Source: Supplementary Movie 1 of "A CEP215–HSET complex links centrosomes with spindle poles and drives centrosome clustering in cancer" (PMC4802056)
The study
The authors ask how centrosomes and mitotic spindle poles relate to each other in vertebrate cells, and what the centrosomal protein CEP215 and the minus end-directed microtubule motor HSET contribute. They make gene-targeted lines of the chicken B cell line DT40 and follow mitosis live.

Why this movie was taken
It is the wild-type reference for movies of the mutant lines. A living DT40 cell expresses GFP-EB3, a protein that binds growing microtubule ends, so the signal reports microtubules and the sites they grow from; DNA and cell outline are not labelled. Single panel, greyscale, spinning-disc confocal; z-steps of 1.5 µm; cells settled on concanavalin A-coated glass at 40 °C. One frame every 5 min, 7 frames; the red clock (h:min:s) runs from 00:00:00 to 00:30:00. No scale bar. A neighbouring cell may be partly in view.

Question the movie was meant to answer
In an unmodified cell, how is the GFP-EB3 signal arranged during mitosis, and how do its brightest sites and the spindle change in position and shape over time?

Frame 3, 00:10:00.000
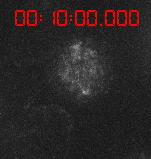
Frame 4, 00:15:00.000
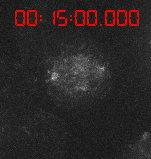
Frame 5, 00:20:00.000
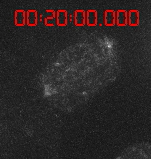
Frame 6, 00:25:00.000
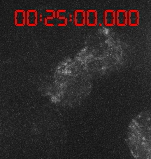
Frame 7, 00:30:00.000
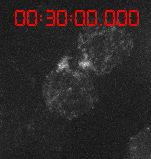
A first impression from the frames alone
The main GFP-EB3 foci change from the far poles to a pair facing each other beside the division site. Seen: at 25 min GFP-EB3 still marks both far ends. At 30 min each daughter has one strong focus next to the other daughter, and the pair is about a quarter as far apart as the poles were. The lower daughter has no bright far pole left; the upper daughter's outer rim is partly under the clock. Known: centrosomes or single centrioles can move toward the intercellular bridge in some animal cells, but movement in both daughters was uncommon in three epithelial lines. Inference: both centrosomes may relocate quickly and synchronously in this B cell. Alternatively, new growth sites form at the division site while the polar centrosomes lose activity. The background does not predict either.

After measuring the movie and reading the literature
Microtubule growth sites end beside the division site
In the one normal chicken B cell filmed, the brightest microtubule growth signal goes within five minutes from the two far ends to a pair of spots facing each other beside the cut, but weaker signal was already near there, so the movie cannot show whether the centrosomes travelled.

Three tests that would decide the cause cannot be run on these files: a centriole marker, faster sampling, and the z-stack. What follows separates what is seen from what is untested.

Seen, in 1 of 1 wild-type DT40 cells: GFP-EB3 is bright at the two far ends 25 min into the movie, and at 30 min the brightest sites are two compact foci facing each other where the daughters part. The poles were 84.8 px apart and the foci are 23.0 px apart, ratio 0.27. The foci are 7.0 and 6.2 times median cell signal, the next peak 3.0; nothing is saturated or repeated. The lower far pole fades to about rim level. The upper cannot be fully judged because the clock covers rows 7-28.

Also seen: at 25 min, with both poles lit, the furrow side already carries signal of 2.3-3.4 times median, the strongest equal to a pole. The later foci lie within 8 px of two of these patches. That match is weak, since several peaks on a small cell make it fairly likely by chance, and the patches are broader than the foci.

In mutants of the same series, facing signal at the division site appears in 3 of 5 movies, but a clean switch in 0 of 5. s4 has facing wedges with far foci retained. s7 has wedges, then one strong focus in one daughter. s8 has a midzone bundle, then facing wedges, yet far-side peaks persist in frames 22-24, so it does not show poles fading. s5 and s6 lack the pattern. So facing signal can exist without the poles having left, at least in the mutant s4.

Untested: the cause. I slightly prefer microtubules flanking the midbody gathering into foci while the poles quieten (about 45%) over both centrosomes moving to the bridge (about 38%). Rolling or a changed plane has about 14%; the paper does not say whether the movies are projections.

The source paper does not describe this in the text searched, in Fig. 3, in Supplementary Fig. 6 or in any supplementary caption. Neither reading is a new kind of event. The nearest paper opened, PMC8933627, reports both centrosomes moving toward the bridge in most HeLa cells. An earlier study finds this in a minority, so the literature disagrees on frequency. What could be new is only the cell type and the near-synchrony, resting on one cell and one interval.

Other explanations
1. Both centrosomes move to the bridge, about 38%. For: compact bright foci replace the poles; 34-39 px is about 5-6 um if the cell is about 11 um wide (assumed, no scale bar), about 1 um/min, feasible; movement in both daughters is usual in HeLa in one study; s7 ends with one compact focus at the contact, 4.3x. Against: furrow-side signal was present before the poles went; s4 shows division-site signal with far foci retained; no intermediate position seen. Arrival of centrosomes at existing furrow-side microtubules is counted here.
2. Daughters roll or tilt, or the plane shown changes, about 14%. For: cells turn between frames, z-step 1.5 um, and the Methods do not state plane or projection for live movies. Against: both foci face the division site, and facing signal recurs in 3 of 5 mutants.
3. Noise, saturation or display artefact, about 3%: foci at 6-7x median, no saturation, no duplicates.

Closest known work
Nearest: PMC8933627 (opened): most HeLa cells move both centrosomes from polar ends toward the cytokinetic bridge, mostly to within 4 um, one before the other; zebrafish cells usually one. Same: final geometry. Differs: centrosome markers, cell types, finer time sampling. Left as new: at most the cell type (chicken B cell) and near-synchrony within 5 min, neither established here.
PMC2893098 (opened): centrioles to the bridge from both daughters in 0/12 KP-7.7, 1/11 MCF 10A, 3/16 HeLa, 2/22 centrin1-EGFP HeLa; this agrees with the first reader's 'uncommon' and conflicts in frequency with PMC8933627.
PMC13121839 (opened, passages only): telophase microtubules compact into anti-parallel bundles in the bridge; no EB3 foci in the passages read.
PMC3841192 (not opened, abstract only): midbody microtubules in rat cells. No B-cell or DT40 report found in two searches.

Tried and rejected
Saturation, repeated frames and noise rejected for the main movie. s4 and s5 contain runs of repeated frames (s4 31-34 and 35-37; s5 mostly pairs), so they are not used for timing and s4 counts as one late image. A reading of s8 as clean loss of the far focus was dropped after the peak list showed far-side peaks in frames 22-24. Position match of frame 6 patches to frame 7 foci was downgraded because many peaks make such a match likely by chance. Half-max areas do not support a simple one-to-one patch-to-focus identity. Segmentation did not split the daughters. s9 not opened (five-movie limit).

